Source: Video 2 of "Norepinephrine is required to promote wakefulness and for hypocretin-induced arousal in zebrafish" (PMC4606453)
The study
The authors use mutants, drugs and optogenetics in zebrafish larvae to test what norepinephrine does in sleep and wakefulness, and how hypocretin (Hcrt) neurons of the hypothalamus interact with the locus coeruleus (LC), a norepinephrine source in the brainstem.

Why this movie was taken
It tests the functional link between the two cell groups. The larva is Tg(hcrt:ChR2-EYFP), so its Hcrt neurons carry the blue-light-activated channel ChR2; a companion movie uses control hcrt:EGFP larvae. Filmed is a single LC neuron expressing the calcium sensor GCaMP6s (shown in grey, brighter when calcium rises) from a dbh promoter, in a live 5-day-old larva, paralysed and embedded in agarose, by confocal microscopy. The Hcrt soma region, a separate area, received ten 0.3 s pulses of 488 nm light over 3.2 s; frames labelled 'Stimulation' mark these periods, when the LC was not imaged. Two trials are shown. Imaging was at 4 Hz, 30 s per trial; whether the file keeps every frame is unsure. No scale is given.

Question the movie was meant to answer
Does GCaMP6s fluorescence in the LC neuron differ before and after the light pulses, and is it similar in both trials?

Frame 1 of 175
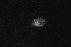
The cell at the centre is one noradrenergic neuron of the locus coeruleus, a small hindbrain group whose axons spread norepinephrine widely through the brain and promote arousal. It expresses dbh, the gene for the enzyme that makes norepinephrine from dopamine, so the dbh promoter directs GCaMP6s to it. When such a neuron fires, voltage-gated channels admit calcium, which binds GCaMP6s and brightens it; the slow sensor smooths spikes into a signal lasting a second or more.

Upstream, out of view, are the hypothalamic Hcrt neurons. In other work, their axons reach the LC, and hypocretin excites LC neurons through G-protein-coupled receptors; these neurons can also release glutamate. Blue light opens ChR2, depolarises the Hcrt cells and should make them release transmitter. The experiment asks whether that drive raises calcium in this LC neuron, with paralysis removing movement but not sensory responses to light.

Before any pulse, the soma shows modest GCaMP6s fluorescence, strongest in a crescent along one side with a dimmer interior, probably cytoplasm around a nucleus that largely excludes the sensor. This fits a resting or weakly active cell, but one frame cannot show whether it is silent or firing tonically; it only provides a starting baseline.

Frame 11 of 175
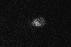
The LC neuron stays near a modest calcium level, with no burst-sized transient before any light reaches the Hcrt cells. Its GCaMP6s signal is not perfectly flat, however: over about 2.5 s, if every frame was kept, it sags by some 15% and climbs back, ending slightly above where it began. Both swings develop across several views and exceed the flicker, so the cell may be firing at a gently varying rate rather than resting silently.

That would be unremarkable. In awake mammals, LC neurons fire tonically at about 1–3 Hz and add short bursts to salient events (PMC3657625), and this slow sensor would blend such spikes into a wavering glow. The swing is too small to call a response, and it means this level need not be the lowest the cell can reach.

One side of the soma stays nearly twice as bright as the other throughout, although the fine bright spots rearrange in every view and are noise. The dimmer side is therefore a real feature, perhaps a nucleus that largely excludes the sensor or a thinner part of the cell.

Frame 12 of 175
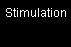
The Hcrt neurons should now be driven by blue light, while the LC neuron goes unobserved: the label replaces its image, so the loss of GCaMP6s signal is not a fall in calcium. Ten 0.3 s pulses in 3.2 s leave gaps of only about 20 ms, making the light almost continuous. ChR2 opens within milliseconds and admits cations, so the Hcrt cells probably fire throughout, although nothing here records their spikes.

In other neurons, glutamate acts within milliseconds, whereas neuropeptide release usually needs sustained firing and its receptors act over seconds. Either could excite the LC neuron, but the blind period hides the response's onset and so its delay. GCaMP6s fades slowly enough that calcium raised late in the train should still show when imaging resumes. The larva could also see the blue light, so a rise alone would not prove Hcrt drive; the hcrt:EGFP controls address that.

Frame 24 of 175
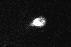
The LC neuron emerges from the stimulation period with strongly raised calcium: its soma signal is more than three times its pre-stimulus level on the display, and about half of its area is near-saturated with GCaMP6s signal. This far exceeds the earlier swings, and the surroundings stay dark, which argues against a general gain in illumination. The neuron has probably been firing a burst, with calcium entering through voltage-gated channels. A taper on one side, probably the base of a neurite, also brightens.

The timing fits excitation by the Hcrt cells, directly or through intermediate neurons. Glutamate could trigger spikes quickly; in mouse slices, orexin (hypocretin) depolarises LC neurons and also enlarges their voltage-dependent calcium signals (PMC3869224). The blind period hides which came first, and saturation hides the true peak. One side of the soma stays patchier, but at this resolution that need not mean local calcium differences. One trial cannot exclude a visual response or a chance burst; decay and repetition will be informative.

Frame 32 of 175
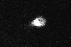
The LC neuron holds its calcium near the peak for about 1 s after imaging resumes, then already begins to lower it. By about 2 s, if every frame was kept, the soma signal is about 10% down, a small but steady fall larger than the flicker, and the near-saturated share of the cell has shrunk from about half to about a third. The dimmer side, which is not saturated, fades along with the rest.

The short plateau could mean that firing outlasts the light slightly. It could equally come from saturation, of the display or of the sensor itself, since strongly loaded GCaMP6s stays bright while calcium starts to fall. Continued firing would fit hypocretin-receptor signalling better than glutamate: in mouse histamine neurons, orexin release drives sustained spiking while the glutamate-driven output peaks early and decays (PMC4022832). The fluorescence cannot separate these.

The dimmer patch keeps its place within the soma at high calcium as it did at low calcium, which supports a sensor-poor nucleus or thinner cytoplasm there rather than a local calcium difference.

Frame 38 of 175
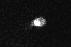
The LC neuron keeps lowering its calcium: by about 3.5 s after imaging resumed, if every frame was kept, its soma signal is about a fifth below the first view after the light. Over the last 1.5 s the near-saturated part contracts toward a compact core, while the dimmer side and the tapered end grow greyer. The fall continues the one that began at about 1 s, and the cell remains far above its pre-stimulus level.

Firing has probably slowed or stopped, so pumps and exchangers in the plasma membrane, with uptake into the endoplasmic reticulum and mitochondria, can outpace calcium entry. GCaMP6s then releases its calcium with a lag. A slow decline fits either fading drive after the Hcrt cells lost their light, or sensor and clearance kinetics alone.

The edges need not clear calcium first: they are thinner and hold less sensor in the optical section, so they would drop below display saturation sooner even if calcium fell evenly.

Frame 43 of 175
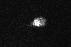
The LC neuron goes on clearing calcium, steadily and without a visible new burst. Over roughly 1.25 s, if every frame was kept, its soma signal falls by about another 14%, the near-saturated core breaks into smaller patches and the dimmer side turns greyer, yet the cell still stands at more than twice its pre-stimulus level. The fall is now somewhat faster than in the first 2 s, as expected once less of the cell is hidden by display saturation and the sensor itself is less fully loaded.

A renewed strong burst would have interrupted this slope, so excitation is probably waning. Loss of Hcrt drive may be enough, but the LC may also restrain itself: in mouse LC neurons, self-released norepinephrine acts on alpha-2A receptors that open inward-rectifier potassium channels, producing spike-frequency adaptation and hyperpolarisation after firing (PMC12510684). That brake is not visible here, and weak continued firing could be prolonging the tail.

The dimmer side keeps its place as the cell fades, consistent with a sensor-poor nucleus or thinner cytoplasm there rather than a separate calcium event.

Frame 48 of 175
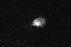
The LC neuron keeps lowering its calcium, and no fresh burst interrupts the fall. Over about 1.25 s, if every frame was kept, the near-saturated GCaMP6s signal contracts from a broad part of the soma to a small core, and the dimmer side greys further. Single frames waver, so only the overall trend is secure, and the cell still looks brighter than at baseline.

About 6 s after imaging resumed, this tail is long for a burst that ended with the light, since GCaMP6s in other neurons usually loses half its signal within a second or two after modest activity. Occasional spikes, perhaps sustained by lingering hypocretin-receptor signalling, could be slowing the return. Alternatively, a heavy calcium load may be leaving slowly, as mitochondria that took up calcium during the burst release it again. A smooth decline fits both explanations, and without a voltage recording the fluorescence cannot separate them.

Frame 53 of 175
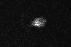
The LC neuron continues to clear calcium, and both sides of its soma share in the decline. Over about 1.25 s, if every frame was kept, the soma signal drops by nearly a fifth: the last near-saturated GCaMP6s signal shrinks to a few small patches while the rest of the soma greys. With less of the cell hidden by display saturation, the similar fall on the brighter and dimmer sides fits cell-wide clearance rather than loss from the thin edges alone. The fine patches still rearrange between frames and are not local calcium events.

Bleaching of the sensor is a less likely cause, since the baseline showed no steady loss before stimulation. Imaging GCaMP6s probably also uses blue light, which could reach ChR2 in any Hcrt axons near this cell. Calcium falls while imaging continues, so such stray activation, if present, is not enough to hold the response at its height. That favours the stimulation period as the trigger, though a visual response remains possible.

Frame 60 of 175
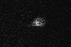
The LC neuron is moving closer to its resting calcium level. Over about 1.75 s, if every frame was kept, the last near-saturated patches of GCaMP6s signal give way to mid-grey across most of the soma, with only a modestly brighter core. The display no longer hides the brightest part, so the fall there is now visible directly. It is still gradual, with no rebound beyond flicker, so a strong new burst is unlikely. The flattened edge in the latest frame is probably compression, not a change in cell shape.

About 9 s after imaging resumed, the response has far outlasted the 3.2 s of light. If spiking lasted for part of that time, the neuron's axons would probably have released norepinephrine beyond the stimulus too, which would suit a system that sets arousal over seconds rather than relaying brief signals. Calcium in the soma cannot show that release. A return to baseline would let the second trial start from a comparable state.

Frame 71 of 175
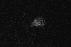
The LC neuron brings its calcium signal down past the level it had before the light. Over about 2.75 s, if every frame was kept, GCaMP6s signal in the soma sinks from mid-grey with a bright core to a dim, fairly even grey, crossing the pre-stimulus level about 10 s after imaging resumed and ending about a quarter below it. The fall is smooth, with no rebound larger than the flicker. The flat edge seen earlier has gone, supporting compression as its cause.

The elevation has been temporary, so the Hcrt stimulation, if it was the trigger, did not lock this cell into a lasting high-calcium state. ChR2 closes within tens of milliseconds of darkness, so direct light drive ended long ago.

The dip has several possible causes. The cell may have been firing tonically before the light and may now be pausing, perhaps through alpha-2 autoreceptors, or its starting level may have been raised by earlier activity. Sensor bleaching would also lower the signal, though the steady early baseline argues against a large contribution. The signal is still falling, so its floor has not been reached.

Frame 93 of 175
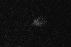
The LC neuron finishes its slow calcium decline and settles well below where it started. GCaMP6s signal in the soma keeps fading through most of the interval and flattens over the last 1.5–2 s, at less than half its pre-stimulus level. This flattening is expected when pumps and exchangers again merely balance the small resting calcium entry. Over the last part of the fall the excess fades with a time constant of nearly 4 s, if every frame was kept.

The undershoot is clear, but its cause is not. The cell may have stopped the tonic firing that held its earlier level, perhaps through alpha-2 autoreceptors and potassium channels, or the earlier level may have been unusually high. The LC cell in the companion hcrt:EGFP movie dims by only about 10% over the same frames, so bleaching alone is a weaker explanation, although another larva may bleach differently. The soma stays faintly visible, so slow tonic firing remains possible.

No rise like the first response appears here, which makes a chance burst a weaker explanation for it. The stimulation label lasts 12 frames, or 3 s at 4 Hz, as expected if the file runs at the imaging rate; where the second trial begins is not marked.

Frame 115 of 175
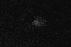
The LC neuron shows a small calcium rise of its own, with no new stimulation period before it. Early in the interval its soma signal climbs by about half within 0.75 s, stays raised for 1–2 s, then sinks back to slightly below where it began over the following few seconds, if every frame was kept. Both sides of the soma brighten, the neurite base brightens too, and the cell keeps its position. A quick cell-wide rise with a slow fall is what a few spikes or a short burst would give through this sensor. A brief focus change, or a join between trials hidden here, cannot be fully excluded, though the signal climbs over several views rather than jumping.

The event is only about a tenth as large as the response to the first light train. LC neurons can fire short bursts to salient events (PMC3657625), so this may be spontaneous activity or a reaction to something unseen. It shows that the cell can still be excited after its calcium fell, and that a small rise can occur without the Hcrt light.

Its fall, with a time constant of about 3 s, is nearly as slow as the end of the large response. Slow clearance and sensor kinetics may therefore explain much of that earlier tail without lingering peptide signalling.

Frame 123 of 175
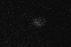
The LC neuron is at rest again after its small rise: over about 2 s, if every frame was kept, its GCaMP6s signal stays at the lowest level seen so far, little more than a third of its level at the start, and the only differences are bright specks that rearrange within the soma from one view to the next. A real event would lift the whole soma and fade over a second or more, as the recent small rise did, so none of these specks counts as one.

The steady level tells us that the cell is not bursting repeatedly on its own, and that continued imaging light, even if some reaches ChR2 in nearby Hcrt axons, does not hold calcium up. With a signal this close to background, slow tonic firing would still be hard to see. This is a lower starting point than before the first train, so fluorescence changes expressed relative to baseline would not be directly comparable between the two trials.

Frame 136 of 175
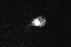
The LC neuron responds again: after a second stimulation period, its soma goes from barely visible to strongly raised GCaMP6s signal, about seven times its level just before, with one side near-saturated. The surroundings stay dark, so the cell has probably fired another burst and admitted calcium. Two large rises, each straddling the light, with only one event about a tenth as big between them, make a chance burst unlikely. The Hcrt-to-LC pathway, if it carries this response, has kept or regained enough transmitter and receptor sensitivity to work again.

The peak is lower than after the first train: in parts of the cell that never saturate it reaches about two thirds of the first. Because it starts from a much lower level, the rise itself is only about a quarter smaller, and relative to its own baseline it is larger. Weaker transmission, a pause in tonic firing that lowers the starting point, mild bleaching or a slight focus change could each contribute. The dimmer side reappears in the same place with a somewhat brighter rim, supporting a sensor-poor nucleus there.

Repetition alone does not exclude a visual response, but in the companion hcrt:EGFP movie an LC neuron given the same light pulses shows no rise, which favours ChR2 in the Hcrt cells as the trigger.

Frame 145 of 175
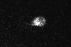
The LC neuron holds its second calcium rise for only about 1 s and then clears it. For the first few views, if every frame was kept, its brighter side stays near-saturated with no further climb beyond the flicker; then the soma signal falls in almost every view, and by the end, about 2.25 s after imaging resumed, it is about a fifth below its highest value and the near-saturated part has broken into patches.

The course resembles the first trial, in which a plateau of about 1 s also gave way to a steady fall. The similar timing suggests that drive ended at a similar point after both trains, or that the same clearance and sensor kinetics shaped both. This signal drops by a larger fraction over the same 2 s, which is expected if less of it is hidden by saturation, so it does not by itself mean shorter firing.

The dimmer side keeps its place, but the dark spot that appears within it is fleeting, so it does not outline the nucleus.

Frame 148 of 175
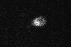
The LC neuron continues to clear its second calcium load. Over about 0.75 s, if every frame was kept, its soma signal falls by a further 16%, the near-saturated GCaMP6s signal contracts from much of one side to a small core, and the rest of the soma greys along with it.

Firing has probably slowed or stopped, letting calcium removal overtake entry. From the same level of signal, the cell took almost as long to make this step in the first trial, so it appears to clear calcium at a similar rate both times. That is expected if the same pumps, stores and sensor kinetics set the tail, and it gives no sign that excitation lingers for a different time after the second train. The whole tail is simply running from a lower peak.

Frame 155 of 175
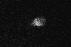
The LC neuron goes on clearing its second calcium load. Over about 1.75 s, if every frame was kept, its soma signal falls by about a quarter: the near-saturated GCaMP6s signal all but disappears from the core and the soma settles to mid-to-light grey, with its dimmer side fading too. One bright spot at the soma edge lasts a single view, too brief for a calcium event with this sensor. The cell still stands at nearly four times its quiet level, so some spiking or slow clearance may continue.

After the first train, the last near-saturated patches took roughly 7 to 9 s to go; here they are almost gone about 5 s after the cell was first seen bright again. Faster clearance is not required: starting from the same signal level, the two falls take almost the same time, so a lower peak decaying at the same rate simply leaves display saturation sooner. The lower peak could reflect less transmitter, less sensitive receptors, a lower starting level, bleaching or focus, while the rise-and-decay pattern itself repeats.

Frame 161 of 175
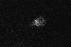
The LC neuron keeps removing calcium after its second response, and no new burst lifts the whole soma. Over about 1.5 s, if every frame was kept, GCaMP6s signal falls by about a third, from mid-to-light grey to a duller grey, on the brighter and dimmer sides alike. A small near-saturated patch shows in the core for one view and is gone by the next, too fast for this sensor to report a burst.

About 6 s after imaging resumed, the cell resembles its state about 10 s into the first tail and has come down to the level it held before the first train. Reaching that level sooner fits a lower peak cleared at a similar rate. The cell is still well above its recent quiet level, so the second response also outlasts the light, by slow clearance, lingering excitation or both.

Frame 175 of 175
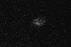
The LC neuron brings its second calcium load down toward the quiet level. Over about 3.5 s, if every frame was kept, GCaMP6s signal across the soma sinks from mid-grey to a dim grey with a slightly brighter core and no new burst, and its final fall has almost the same time constant, nearly 4 s, as after the first train. The bands crossing the cell at the end are probably compression. The movie stops with the cell about half as bright again as just before the second light, so full recovery is not shown, although it is already below its level at the very start.

In both trials, then, calcium is clearly higher after the light than before it, and falls over roughly 10 s. The second peak is lower but rises from a much lower start. This fits Hcrt neurons exciting the noradrenergic LC, which could turn a brief hypothalamic signal into longer arousal drive. The companion hcrt:EGFP cell shows no rise after the same pulses, so a purely visual response is less likely, although that is one cell in another larva. The movie does not identify the transmitter, show a direct synapse or measure norepinephrine release.

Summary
Blue light opens ChR2 in Hcrt neurons, which should release hypocretin and perhaps glutamate. Through direct or indirect connections, these can excite noradrenergic LC neurons, whose spikes admit calcium that GCaMP6s reports. Times assume 4 Hz with every frame kept; the 12-frame stimulation label, 3 s at that rate, supports this.

The LC neuron held a modest, slightly wavering level for about 2.5 s (frames 1–11), then went unobserved during stimulation. By frame 24 its signal was more than three times higher, probably after a burst. It stayed near its peak for about 1 s, then fell steadily, passing its starting level at about 10 s (frame 64) and settling at less than half of it (frames 87–93). A small rise, about a tenth as large, came without a new light train (frames 94–105). After the second stimulation calcium was high again (frame 136), began falling after about 1 s and approached the quiet level over roughly 10 s (frame 175). The neuron thus turned a 3.2 s input into a longer, reversible calcium signal.

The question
Yes: GCaMP6s fluorescence in the LC neuron is clearly higher after the light pulses than before them in both trials. Frames 1–11 against 24–28 show the first rise, and frames 118–123 against 136–140 the second. The trials share direction, a plateau of about 1 s and a nearly identical final decay, with a time constant close to 4 s. They differ in level: in parts of the cell that never saturate, the second peak reaches about two thirds of the first, but it starts from little more than a third of the first baseline, so the rise is about a quarter smaller and the relative change is larger. Saturation hides the peaks of the brightest part, and the blind periods hide onset.

In the companion hcrt:EGFP movie, the LC cell shows no rise after either train, so a purely visual response is less likely. That is one cell in another larva, so it supports rather than proves that Hcrt neurons cause the rise.

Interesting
First, LC calcium outlasts the light by many seconds (frames 24–64). Lingering hypocretin-receptor signalling could prolong firing; in mouse histamine neurons, orexin sustains spiking that glutamate starts only briefly (PMC4022832). Yet the small event between the trains fades almost as slowly, with a time constant of about 3 s, so clearance and sensor kinetics may explain much of the tail. Recording spikes, with and without hypocretin-receptor or glutamate-receptor blockers, would separate these.

Second, the cell settles far below its starting level between the trains (frames 87–93 and 118–123 against 1–11). The drop is clear; its cause is not. Autoinhibition through alpha-2A receptors and potassium channels, known in mouse LC neurons (PMC12510684), may pause tonic firing, or the cell may have been unusually active at the start. Bleaching may add to it, but the hcrt:EGFP cell dims by only about 10% before its second train. Unstimulated imaging would measure bleaching; an alpha-2 blocker with spike recording would test the pause.

Third, the small rise at frames 94–105 lifts the whole soma and the neurite base within 0.75 s, without Hcrt light. It is probably a short spontaneous burst or a response to something unseen; a focus change or a hidden join between trials is less likely but not excluded. Longer recordings without stimulation would show how often such events occur.

